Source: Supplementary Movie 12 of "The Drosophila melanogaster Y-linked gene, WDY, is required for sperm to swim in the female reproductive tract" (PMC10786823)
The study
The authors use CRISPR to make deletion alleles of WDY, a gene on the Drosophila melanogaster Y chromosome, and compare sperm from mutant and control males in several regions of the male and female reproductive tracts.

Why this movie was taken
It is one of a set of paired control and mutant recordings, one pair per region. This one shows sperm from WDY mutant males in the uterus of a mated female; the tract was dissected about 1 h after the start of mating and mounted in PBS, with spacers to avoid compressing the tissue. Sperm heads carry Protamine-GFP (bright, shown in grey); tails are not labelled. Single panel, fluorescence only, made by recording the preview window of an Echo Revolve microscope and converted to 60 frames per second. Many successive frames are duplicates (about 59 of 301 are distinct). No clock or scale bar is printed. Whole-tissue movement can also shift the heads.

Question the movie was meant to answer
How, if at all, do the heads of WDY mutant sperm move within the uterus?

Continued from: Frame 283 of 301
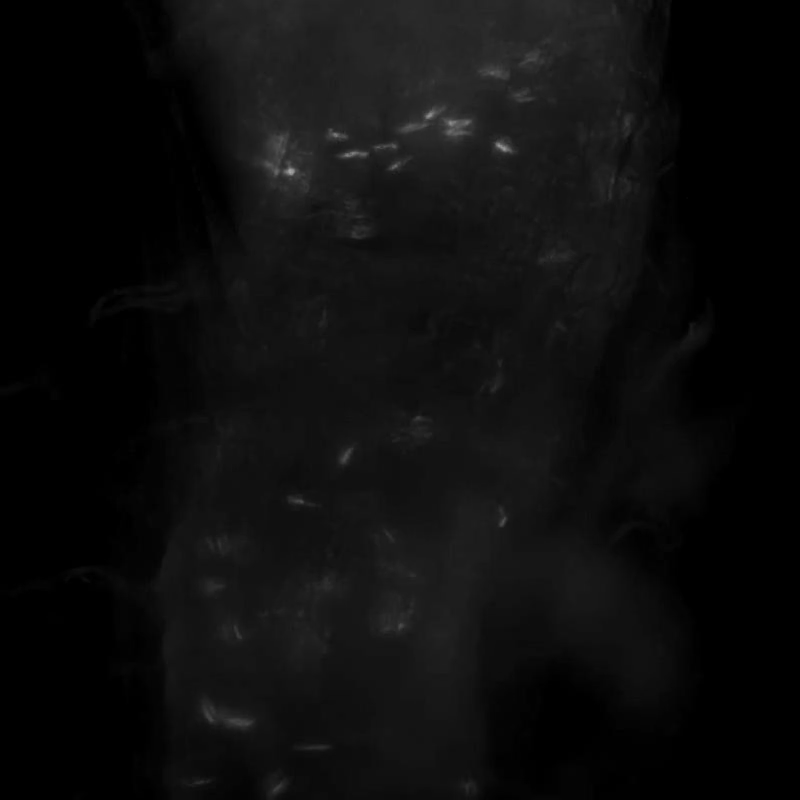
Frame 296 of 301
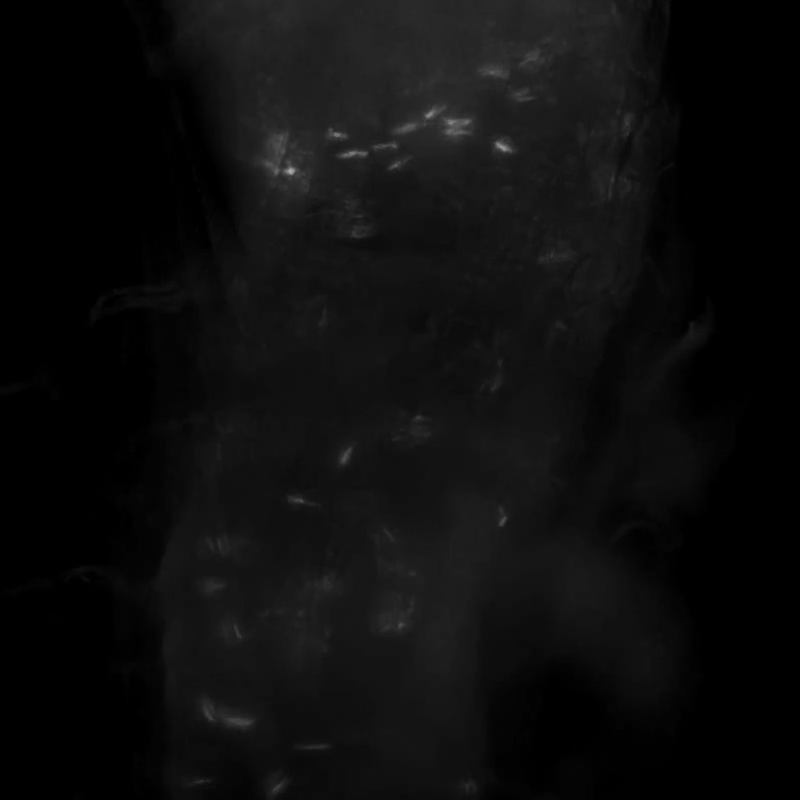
The travelling WDY mutant sperm is still sliding in the same direction at the end of the recording, so its slowdown has not become a stop or a reversal. Its head moves perhaps a fifth of a head length further from the parallel pair, and tilts several degrees more, though it is still less slanted than the fixed head beside it. Its outline stays soft, while the pair, that neighbour and the wall stay put. Persistent one-way sliding with a growing tilt fits a tail drawing the head along a gently curved path, with a pull from an entangled tail as the alternative.

The mid-uterus head holds its new orientation, and the bright pair in the lower uterus parts a trace further; no other head clearly moves. Across the movie, loss of WDY function has not abolished head movement in every sperm, but only a few heads shift and the farthest goes just under four head lengths. Whether this is less than normal needs the paired control, and unlabelled tails could be active behind still heads.

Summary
Sperm from a WDY mutant male lie in the uterus about 1 h after mating began, and Protamine-GFP reports only their nuclei. Motion of the long, unlabelled tail must be inferred from heads that move against still neighbours and a nearly still wall. Over about 5 s of playback, most heads stay put. In the dense group, one sperm slides along its own length in one direction at a fairly even pace, about 0.8 head lengths per second. It reaches a parallel pair by frame 90 (1.5 s), merges optically with it by frame 166 (2.8 s), begins to emerge by frame 183 (3.1 s), clears it by frame 246 (4.1 s), then slows, tilts slightly and moves on to frame 296 (4.9 s), just under four head lengths in all. Among the scattered heads, short streaks appear by frame 22 (0.4 s), fade, return nearly one head length farther along the uterus by frame 53 (0.9 s) and fade again by frame 109 (1.8 s). Near mid-uterus, one head starts to dip around frame 166 (2.8 s), rounds a bend by frame 215 (3.6 s), slides on briefly and stops, about one head length from its start. In the lower uterus, two bright heads slowly part. No contraction carries the sperm.

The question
WDY mutant heads are mostly stationary in the uterus, but a few move independently: one slides past fixed neighbours (frames 1, 53, 128, 215 and 296), one rounds a bend (166 to 246), one comes and goes in depth (22 to 109), and two part slightly (128 to 296). No head shows a regular beat or substantial transport along the organ, although only about ten distinct images per second were recorded, so beats faster than about five per second would be missed. Some heads therefore do move locally. The tails are unlabelled, so still heads may have active tails, and a tug from another tail could move a head. In the paired control recording (Supplementary Movie 11), the uterus holds many more sperm and loose heads rearrange almost everywhere within a second. After allowing for whole-tissue shift, about 63% of the bright head area keeps its place over half a second, against about 96% here. This points to reduced movement in the mutant, but it is a rough comparison of one tract each, with different sperm density, brightness and tissue motion.

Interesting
1. Mutant sperm differ sharply: one travels while adjacent heads stay fixed. Residual motility may vary between cells, or tails may be differently trapped. The difference is clear; its cause is uncertain. Label the tails and track many sperm, then repeat after releasing them into buffer.

2. The travelling head keeps its pace while passing the pair without visibly displacing it, and the mid-uterus head turns and then follows its new direction. Both may follow tracks set by their own tails or by bundled neighbours. In other work nearly all *Drosophila* sperm in the female tract move tail first (PMC3098850), which fits heads being towed. I am confident of the paths, but only moderately of this explanation. Dual-colour head and tail imaging in three dimensions could identify the leading end and what pulls it.

3. In the lower uterus, two bright heads already meeting at an angle in frame 1 draw apart, mostly after frame 128. The steeper one shifts about a third of a head length along its own axis and its partner less, the opposite way. Each tail may be pulling weakly, or a shared bundle may be loosening. My confidence that they part is moderate, and in the cause low. Mixed matings with differently labelled heads and faster volumetric imaging would help.

